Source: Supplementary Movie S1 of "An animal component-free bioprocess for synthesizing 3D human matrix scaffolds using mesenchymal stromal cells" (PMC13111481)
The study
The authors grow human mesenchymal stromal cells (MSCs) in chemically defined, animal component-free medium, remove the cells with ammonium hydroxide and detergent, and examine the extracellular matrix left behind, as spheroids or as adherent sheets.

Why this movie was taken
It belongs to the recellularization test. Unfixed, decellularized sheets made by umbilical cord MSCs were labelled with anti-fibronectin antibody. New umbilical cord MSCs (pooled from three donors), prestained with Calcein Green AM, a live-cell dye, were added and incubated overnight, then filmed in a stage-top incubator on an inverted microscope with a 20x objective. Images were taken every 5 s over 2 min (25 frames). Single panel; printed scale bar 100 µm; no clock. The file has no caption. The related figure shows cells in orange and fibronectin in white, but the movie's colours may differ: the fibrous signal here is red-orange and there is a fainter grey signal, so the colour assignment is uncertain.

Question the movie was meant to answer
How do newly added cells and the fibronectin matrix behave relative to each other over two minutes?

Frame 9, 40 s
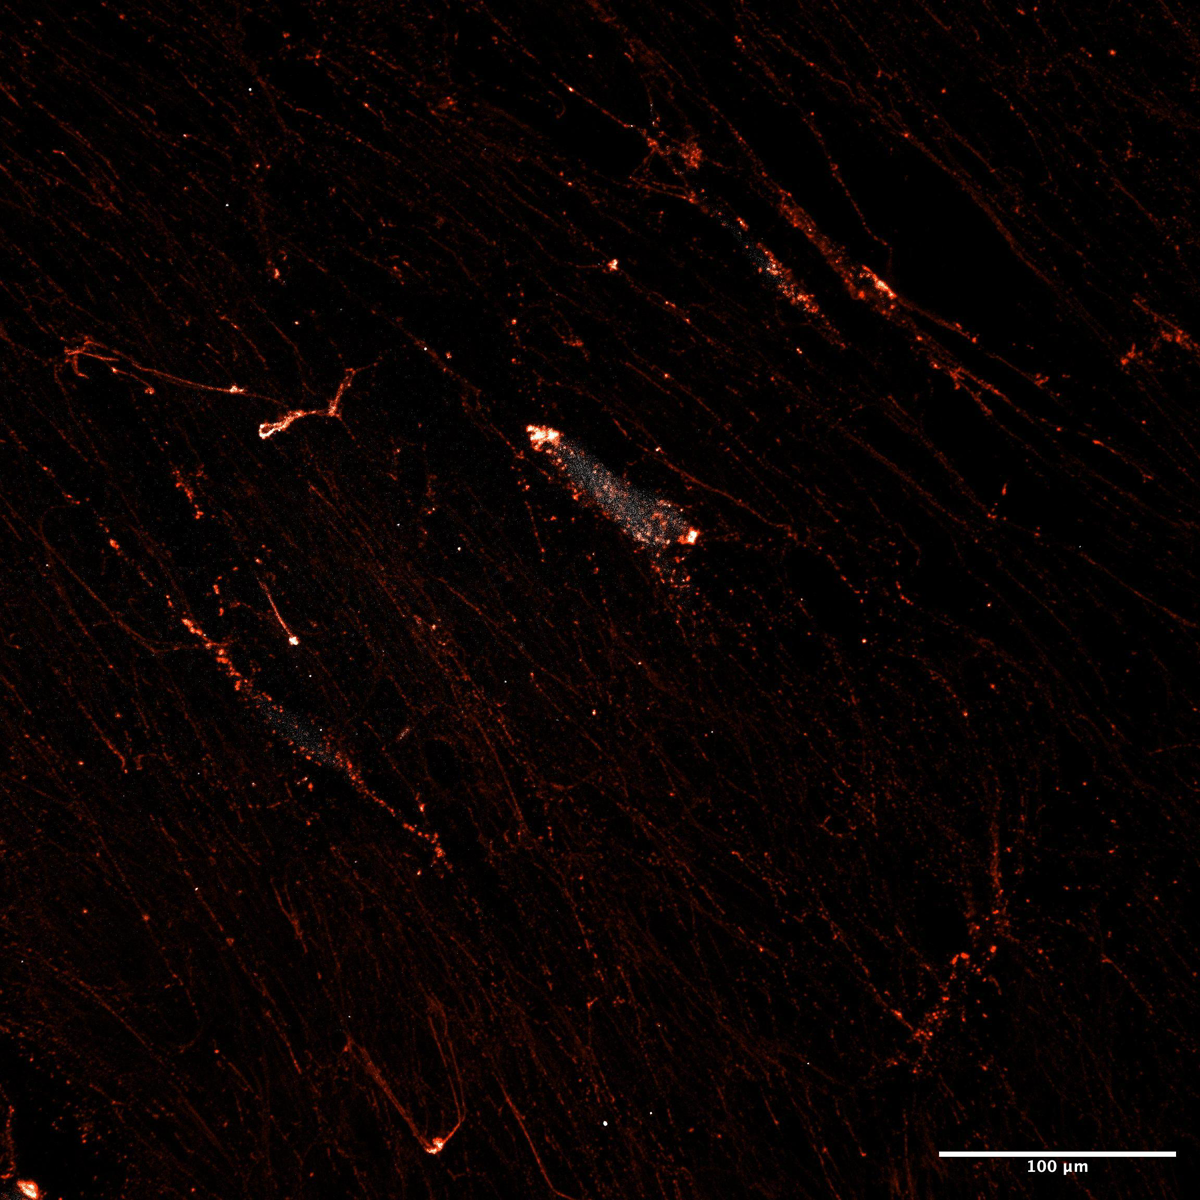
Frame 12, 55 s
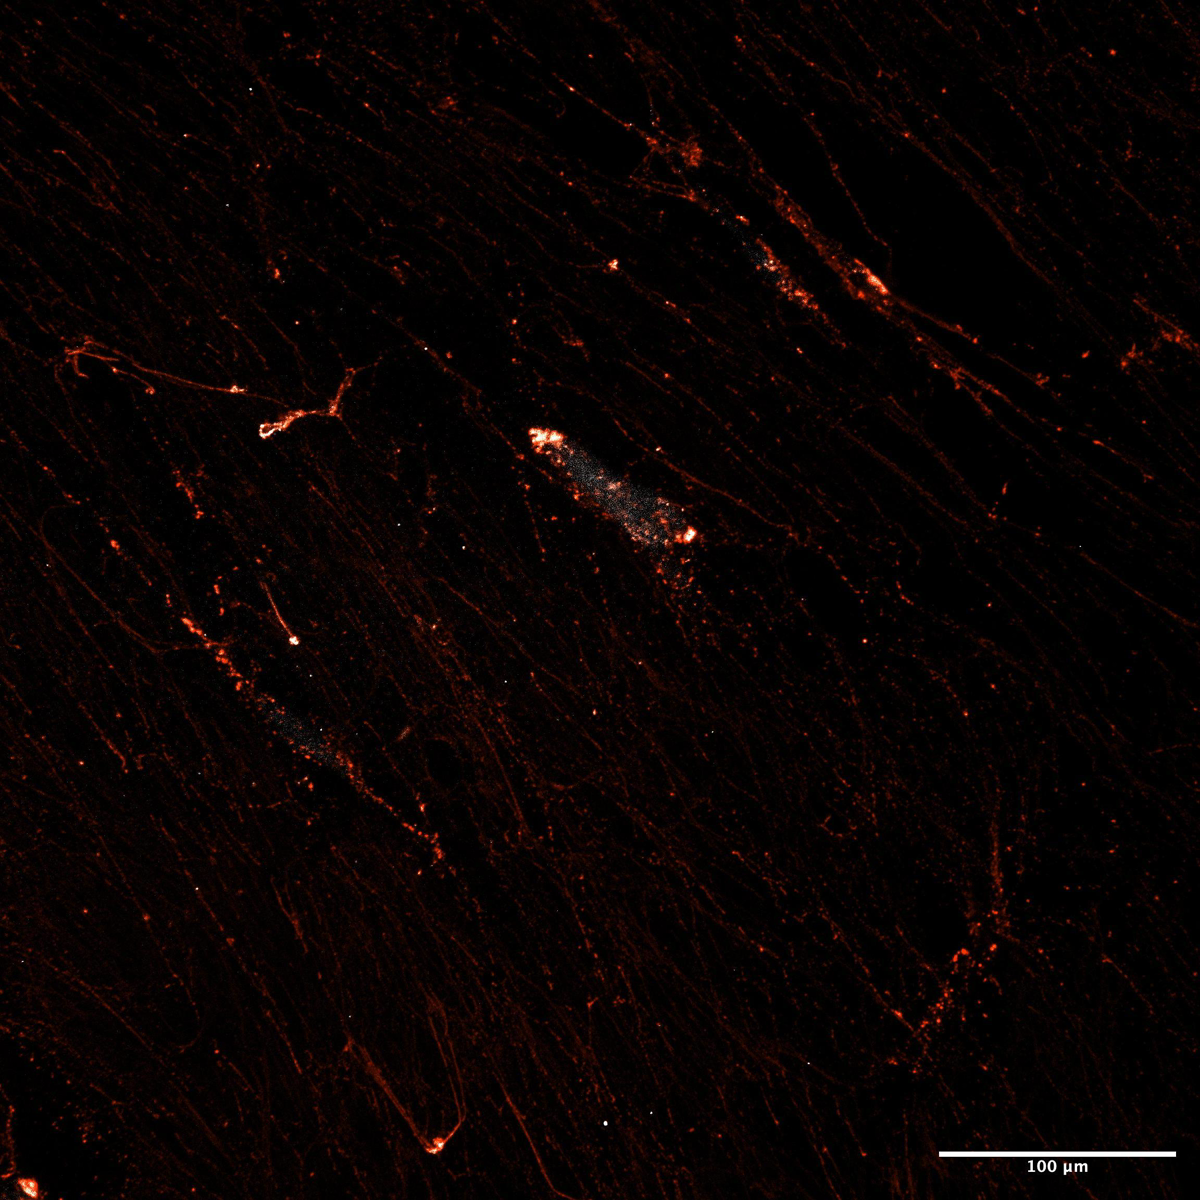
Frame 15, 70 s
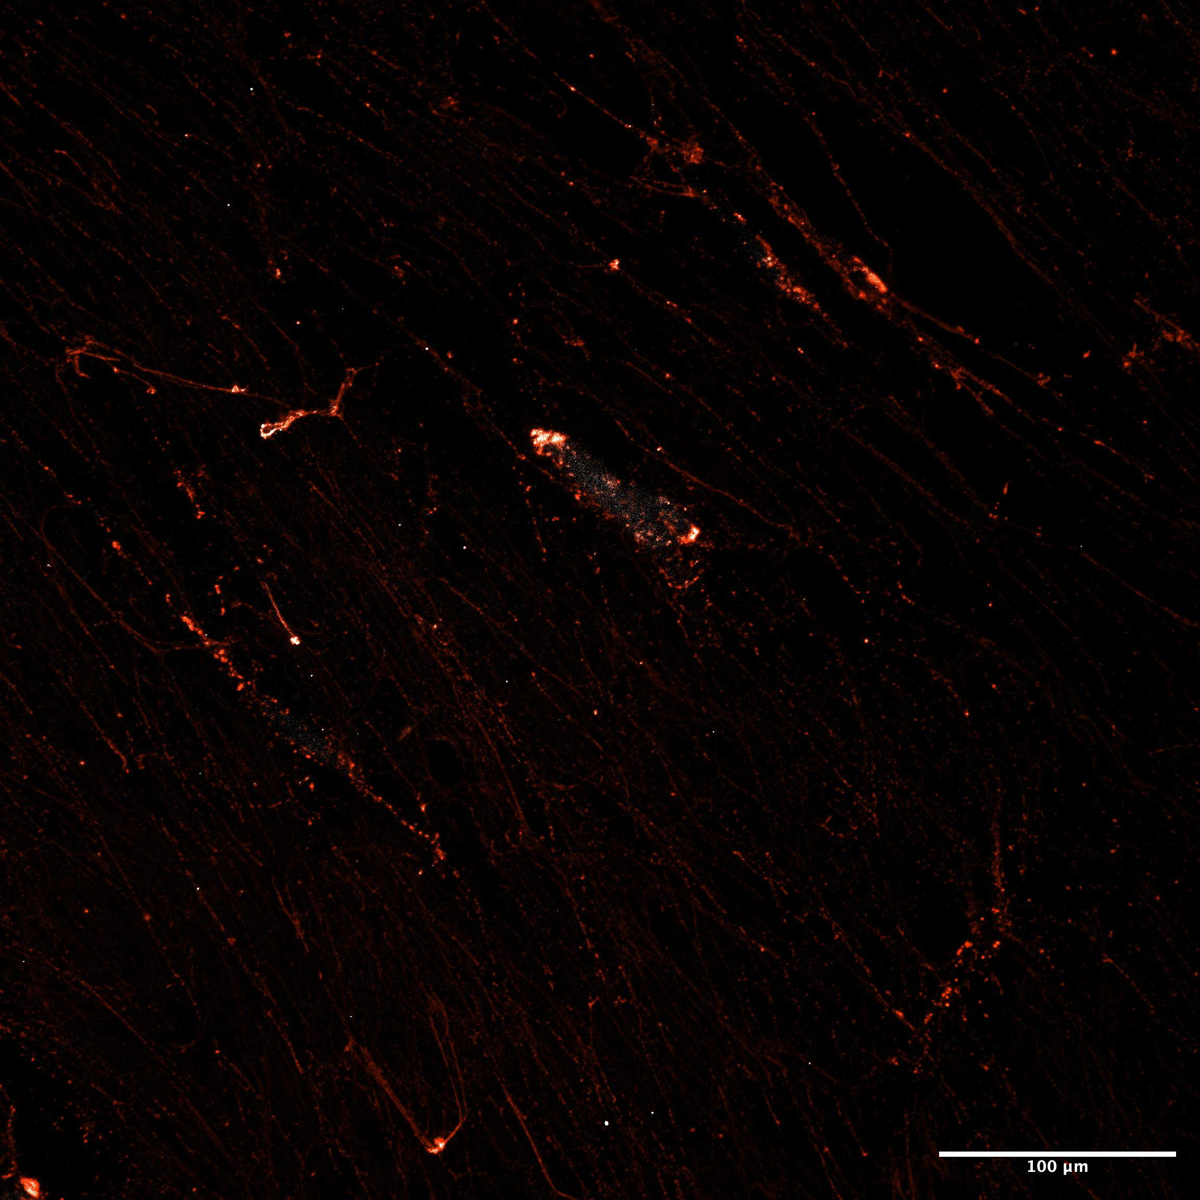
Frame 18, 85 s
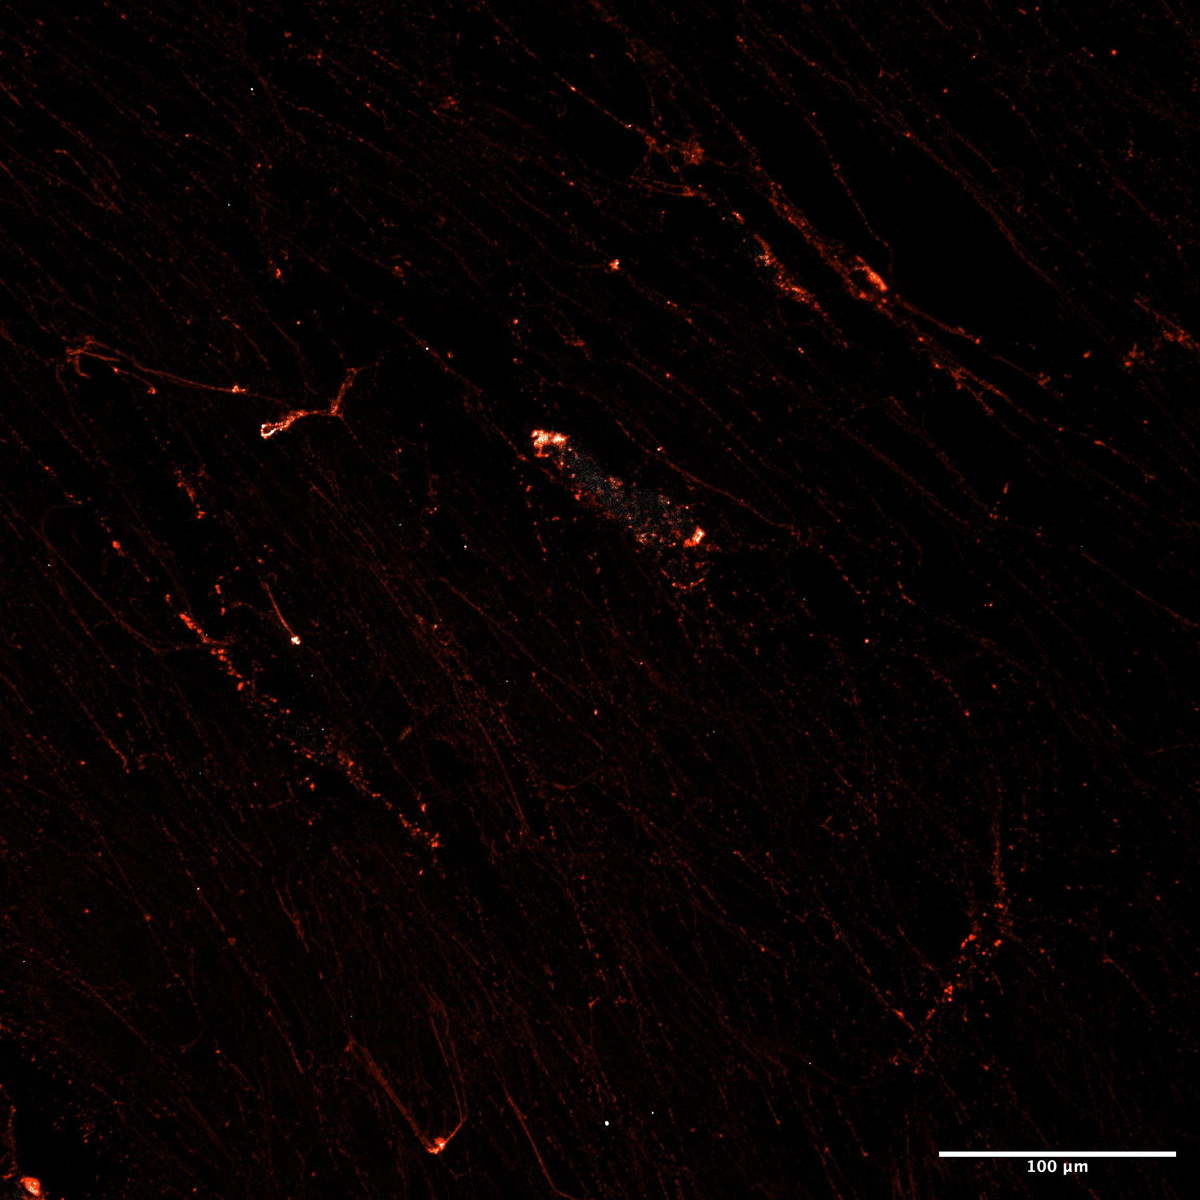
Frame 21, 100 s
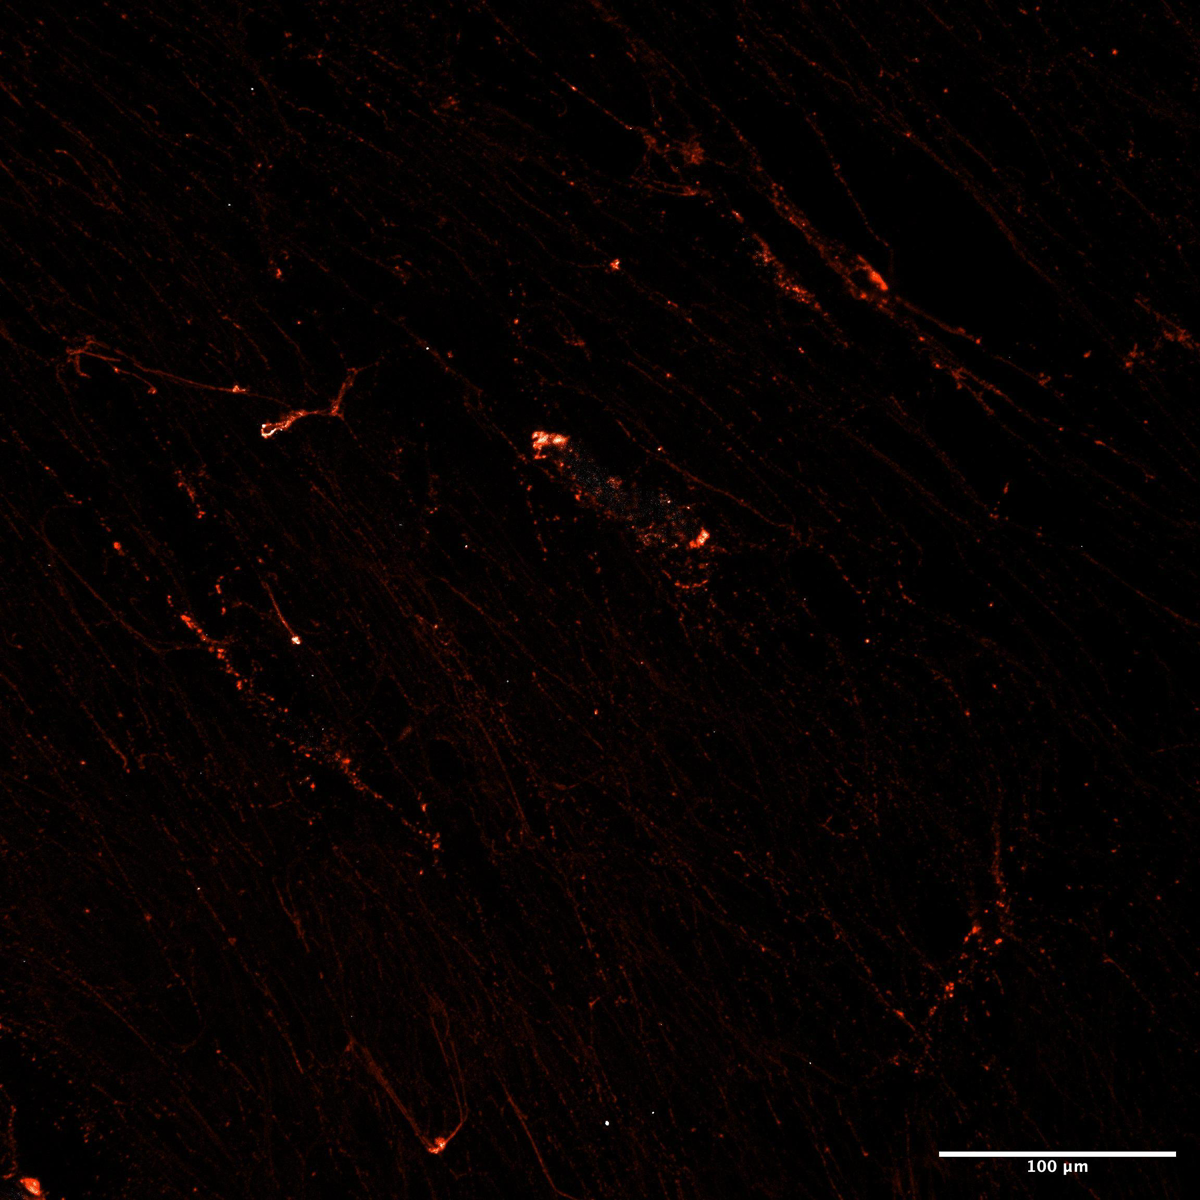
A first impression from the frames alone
Scattered fibronectin puncta assemble into curved rows and then collapse. Seen: loose puncta gradually line up into a curved row, with a second shorter row nearer the cell in the later close-ups (about 85-110 s). The outer row flattens at 115 s and at 120 s becomes a dense tuft nearer the cell with a short trailing strand. The curved rows lie across the fibril axis, so they do not simply trace old parallel fibrils. Inference: puncta may be swept and aligned by a calcein-poor lamella, resembling rows carried on transverse actin arcs or held at a ruffling edge, then drawn in when the edge fails. Fibronectin sorted into transverse rows on this time scale is not explained by the background.

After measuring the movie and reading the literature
Fibronectin dots form a curved row, then retract
Beside one stromal cell in one movie, bright dots of labelled fibronectin move outward for about 90 seconds, line up in a curved row about 20 µm wide, and are pulled back toward the cell in the last 10 seconds.

This is one event, at one cell, in the paper's only movie. Its cause is untested: there is no actin, membrane or depth signal.

At the broad end of the central stromal cell, a fan of fibronectin puncta lines up into a curved row and then collapses. A hint of the row is visible from about 40 s; by measurement it is clear from 75-80 s, convex away from the cell and about 20 µm wide. It straightens at 115 s, and at 120 s a tuft nearer the cell has replaced it.

Bleaching does not explain this: the row keeps its raw intensity while its flanks darken. The arc exceeds randomly scattered copies of the same spots in all five frames sampled from 17 to 24, but not in frames 3-15. The same search finds no arc at seven other places. Static matrix stays sharp and in register to the end.

The first reader's mechanism needs changing. The puncta are not swept inward into a row. Six row spots were traced back; two failed the tracking check, and the other four had all moved outward, by 7-10 µm in 95 s, while 46 nearby control spots stayed put. The outer fan starts back at about 85 s, and everything pulls in during the last two frames. The "trailing strand" is mostly an old static fibril.

The likeliest reading is that the puncta are attached to a thin lobe of the cell that advances, then retracts. Calcein becomes brighter inside the row than outside it from about 60-75 s, as the row sharpens. Several measurements complicate this. In frames 3-7 calcein was slightly brighter outside the later row; a finer profile puts the drop a little inside it; some puncta beyond the row also move; and in the first minute the bright knot moves opposite to the fan. Matrix strands that are slackened and pulled, or internalised puncta, therefore remain possible, and fast motion may distort the final shape.

Figure 7 of the source paper shows this very cell at 0, 1 and 2 minutes, including the tuft, and explains the relocation as tugging on flexible fibres. It does not show the arc; the supplementary picture concerns decellularization only. The nearest paper opened describes outward-moving lamella boundaries without fibronectin cargo; others describe cargo moving inward or matrix moving with protrusions. What is left as new is outward carriage and transverse alignment of fibronectin puncta, seen once. I rate it real but modest. Imaging membrane and actin in depth at 1 s intervals, in many cells, would settle it.

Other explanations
1. Flexible matrix strands slackened and pulled by the cell, with puncta as beads on a looped or transverse fibril: about 17%. For: a fibril end at y 605-623, x 673 moves out and back; knot and fan move oppositely in frames 1-13, as slack might give; the paper describes tugging on flexible fibres. Against: no transverse fibril is seen beforehand, and the right arm of the row appears only around frame 13.
2. Puncta swept INWARD on actin arcs or retrograde flow (the first reader's main idea): about 8%. Against: 4 of 4 reliably traced row spots move outward; inward motion comes only late (outer fan from about frame 18, all from frame 22-23). Drawing in at the end is right.
3. Puncta inside the cell (internalised fibronectin or antibody) at the border of a protrusion: about 8%. No depth information; cannot be excluded.
4. Artefact of bleaching, drift, focus or chance alignment: about 2%. Against: checks. The exact straightness at 115 s and the vertical streak at 120 s may still be scan distortion of a fast-moving object.
Light damage as the trigger of the retraction is possible (heavy bleaching); untested.

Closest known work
Nearest: PMC2535565 (opened, passages): in spreading fibroblasts the edge extends by cycles in which new adhesions advance the boundary between lamellipodium and lamellum; actin flow about 6.2 then 2.4 µm/min. Same: a boundary that moves outward within minutes. Differs: actin and paxillin, flat substrate, no fibronectin cargo. Left as new: existing matrix fibronectin puncta carried outward and lined up across the fibrils at such a boundary, in one event.
PMC5299216 (opened, passages): beads on a lamellipodium, and (in its introduction) fibronectin-coated gold, travel rearward with actin. Same: surface cargo moved by the cell. Differs: inward, no row.
PMC6946139 (opened, passages): 4-10 s imaging of matrix displacement with growing and retracting protrusions. Differs: endothelial sprouts, beads in collagen.
PMC5668372 (opened, passages): platelets pull fibrin along and across fibres; fibroblasts pull collagen hand over hand. Differs: slower, no rows.
PMC7360794 (opened, passages): fibronectin fibrils form under retracting edges; visible light blocks remodelling. Differs: fibrils, not puncta rows.
PMC4167701 (abstract only): lamellipodium advance and retraction cycles. PMC4468872 (abstract only): fibronectin fibrils can look punctate.

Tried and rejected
Spot-count arc test: no excess (p 0.68-1.0), but it also missed the plainly visible arc because neighbouring puncta merge, so it carries no weight. Path-ratio control in random windows: inflated by single fibrils, replaced by checks. Backward tracking: 2 of 6 row spots failed the round-trip check and were not counted. The claim that the broad end moves as one mechanical unit was dropped, because the knot and fan move oppositely in frames 1-13. Bleach-only emergence, drift and focus shift: rejected. Inward sweeping as the origin of the row: rejected by tracking. Late calcein (from about frame 20) is too faint to place an edge firmly. Ten literature searches (openly licensed titles and abstracts only) found no fibronectin puncta sorted into a transverse row.

